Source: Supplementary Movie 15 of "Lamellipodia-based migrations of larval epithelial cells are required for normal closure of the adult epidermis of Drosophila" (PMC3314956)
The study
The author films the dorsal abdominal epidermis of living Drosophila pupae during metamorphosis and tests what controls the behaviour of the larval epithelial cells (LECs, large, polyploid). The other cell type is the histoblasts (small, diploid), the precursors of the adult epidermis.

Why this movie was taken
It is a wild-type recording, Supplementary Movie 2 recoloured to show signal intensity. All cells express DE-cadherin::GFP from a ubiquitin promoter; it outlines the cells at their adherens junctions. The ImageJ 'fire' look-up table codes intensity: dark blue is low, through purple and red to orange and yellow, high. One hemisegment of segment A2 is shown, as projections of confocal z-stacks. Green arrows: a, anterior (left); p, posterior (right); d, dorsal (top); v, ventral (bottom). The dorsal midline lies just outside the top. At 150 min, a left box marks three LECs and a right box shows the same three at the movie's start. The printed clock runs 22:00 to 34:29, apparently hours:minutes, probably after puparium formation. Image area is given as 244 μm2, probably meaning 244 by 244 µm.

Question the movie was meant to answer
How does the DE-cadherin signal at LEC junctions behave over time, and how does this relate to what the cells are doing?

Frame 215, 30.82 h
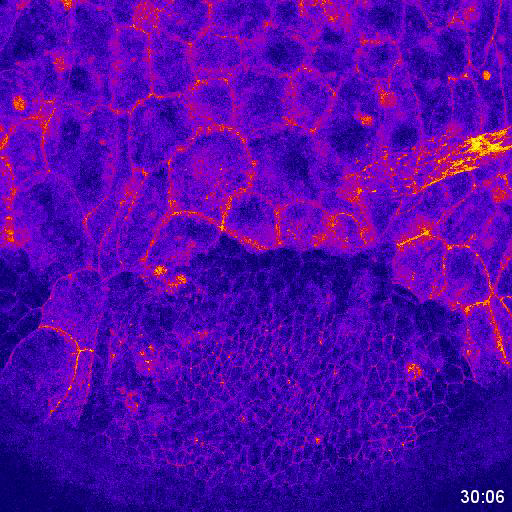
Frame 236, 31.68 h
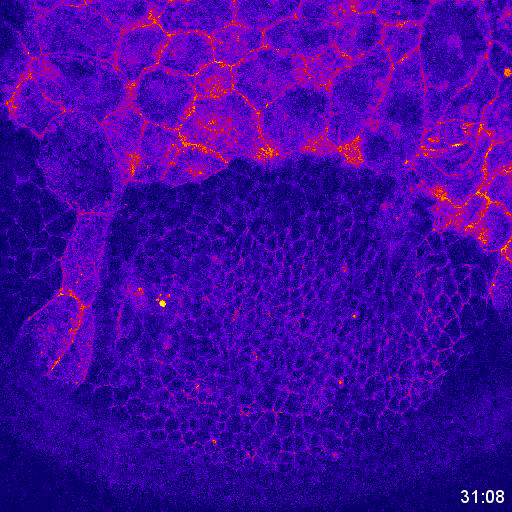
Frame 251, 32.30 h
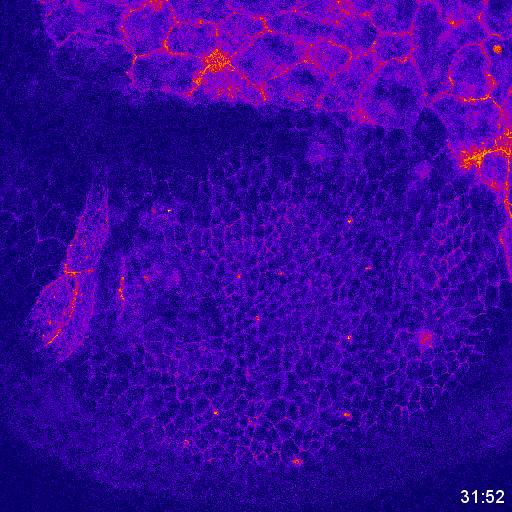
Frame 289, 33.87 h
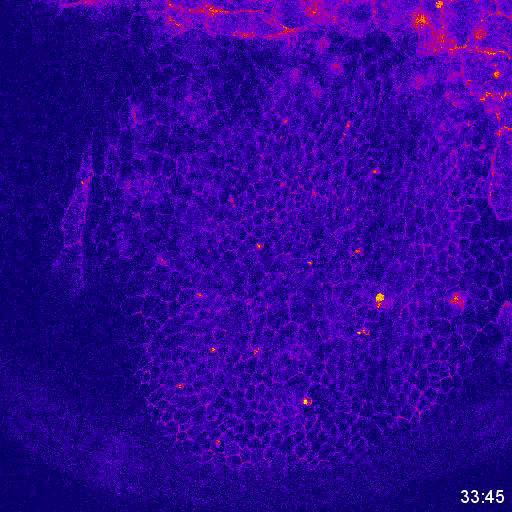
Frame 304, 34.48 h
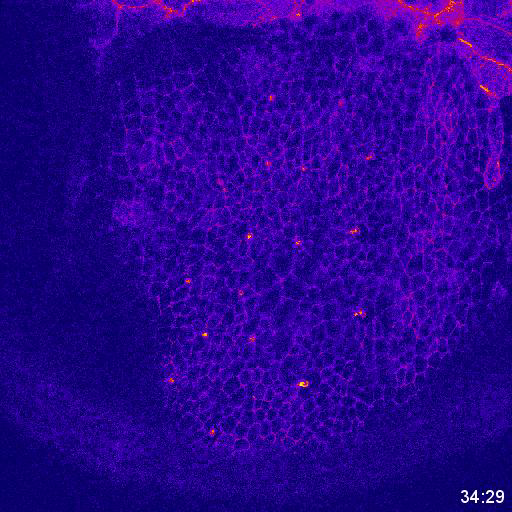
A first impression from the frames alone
The same LECs keep strong junctions with each other but only faint ones with histoblasts. Frames: from 30:06 to 32:46 the transverse and longitudinal junctions between trapped LECs are bright, whereas their long sides facing histoblasts are faint contours. Bright and faint interfaces belong to the same cells and lie a few micrometres apart, so this is better controlled for depth than comparing separate tissues. Established: cadherin at a contact depends on trans binding by the neighbour. Inference: the histoblast partner, or interface tension or turnover, may limit junctional cadherin, so LECs could shed LEC contacts while exchanging them for weaker ones. The main dorsal border is brighter at 28:05-28:14, so this may be local or stage-specific.

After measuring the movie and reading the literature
Trapped larval cells' junctions dimmer against adult cells
In one fly pupa, three large larval skin cells caught between two fields of incoming adult cells keep bright adhesion lines with each other, while their edges against the small adult cells carry about half as much of the tagged adhesion protein; why is untested.

The cause could not be tested: the movie is a projection of one pupa with one ubiquitously driven reporter, and no other movie could be opened. What can be tested is the brightness difference, and it is there.

Three larval epithelial cells (LECs) stay caught between two histoblast fields. Their contacts with each other are bright; their flanks against histoblasts are thin and faint. After converting colour to intensity and cancelling the step between bright and dark cells, LEC-LEC junctions measured 139-190 and mixed edges 69-84 in six hand-traced frames. All 3 of 3 cells show it: by integrated signal LEC-LEC was higher in 60-64 of 65 frames for each pairing followed throughout, and by peak in all. Near the shared vertex it held in 8 of 8 frames. These are repeats of one trio, and slanted, overlapping edges remain a possible contributor.

The contrast should not be extended to LECs at large. At the main front mixed edges were clearly lower in 2 of 4 frames; at 28:53 they matched LEC-LEC (248 against 179-263). In a second cluster they were lower in 3 of 3 frames but began bright. One LEC-LEC contact of the trapped cells was itself only 81-105.

The simplest explanation, inferred, is that histoblasts contribute little. Histoblast-histoblast junctions measured at most 28-52, and mixed edges, about 77, lie between the two like-with-like values, near the geometric mean. Addition of two membranes and pairing across the contact cannot be separated, and low signal in small diploid cells may be a reporter property.

The livelier idea, that a cell edge loses cadherin progressively once a histoblast replaces its neighbour, came out mostly against: of four mixed edges one fell, two rose and one was flat, while LEC-LEC contacts were flat. Whether LECs thereby loosen before being shed is untested.

The source paper measures LEC junctions before the histoblasts arrive and in Rho1 clones, never by neighbour type. The nearest paper opened, PMC8967408, reports high myosin and recoil at the histoblast-LEC boundary; what remains new is the cadherin comparison within single trapped cells. Teng 2017, probably the most relevant, was not available. I rate this an ordinary, small, expected finding.

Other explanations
1. Depth, tilt or overlap. For: projection only; LECs overlap neighbours like roof tiles and their apical fibres lie about 5 µm above histoblasts, so a mixed edge may be slanted. Against: difference persists near shared vertices in 8/8 frames and in integrated signal. Cannot be excluded without z-stacks. About 20%.
2. Time-dependent loss on the exposed edge (tension, turnover). It predicts falling mixed edges. Came out mostly against: only 1 of 4 fell (cell C right, rho -0.63); 2 rose (A left +0.31, A right +0.64); B left flat (+0.10); LEC-LEC flat (-0.18, -0.06). For: cell C and the right cluster (193, 197, 124). A constant effect of tension remains possible. About 15%.
3. Concentration in shrinking LEC-LEC junctions. Against: they were already 151-286 at frame 193, before both flanks faced histoblasts. About 5%.
4. Bleaching, scaling, saturation. Against: same-frame comparison; about 0.07% of pixels at the top of the scale. Below 5%.

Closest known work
Nearest opened: PMC8967408. Same interface: myosin II and laser recoil among histoblast junctions are highest at the histoblast-LEC boundary. The passages read give no cadherin level by interface; what is left as new is the cadherin comparison within single trapped LECs.
- PMC3314956 (opened): same movie, falling LEC junction signal, no interface classes.
- PMC7132776 (opened): boundary LECs constrict with junctional myosin; cites Teng 2017.
- PMC11472926 (opened): low endocytosis reduces LEC junctional E-cadherin; LECs bordering histoblasts excluded.
- PMC13615693 (opened): cites Michel and Dahmann 2020 and Teng 2017 for E-cadherin loss and higher turnover before dorsal midline LEC extrusion.
- PMC8335404 (opened): E-cadherin within histoblasts.
- PMC5443664 (abstract only): heterotypic cadherin contacts in the eye.
- Teng et al. 2017, Development 144:95: not found in the open collection, not read; may already report this interface.

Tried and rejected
- Progressive loss at exposed edges: 1 of 4 fell, 2 rose, 1 flat.
- Strict weakest-partner rule: mixed edges are about twice histoblast-histoblast.
- A rule for all LECs: fails at the main front at frame 190, mixed at 204.
- Depth as sole cause: not supported near vertices, but not excluded.
- First traces missed three LEC-LEC junctions, corrected; the first histoblast-ridge script failed and was redone.

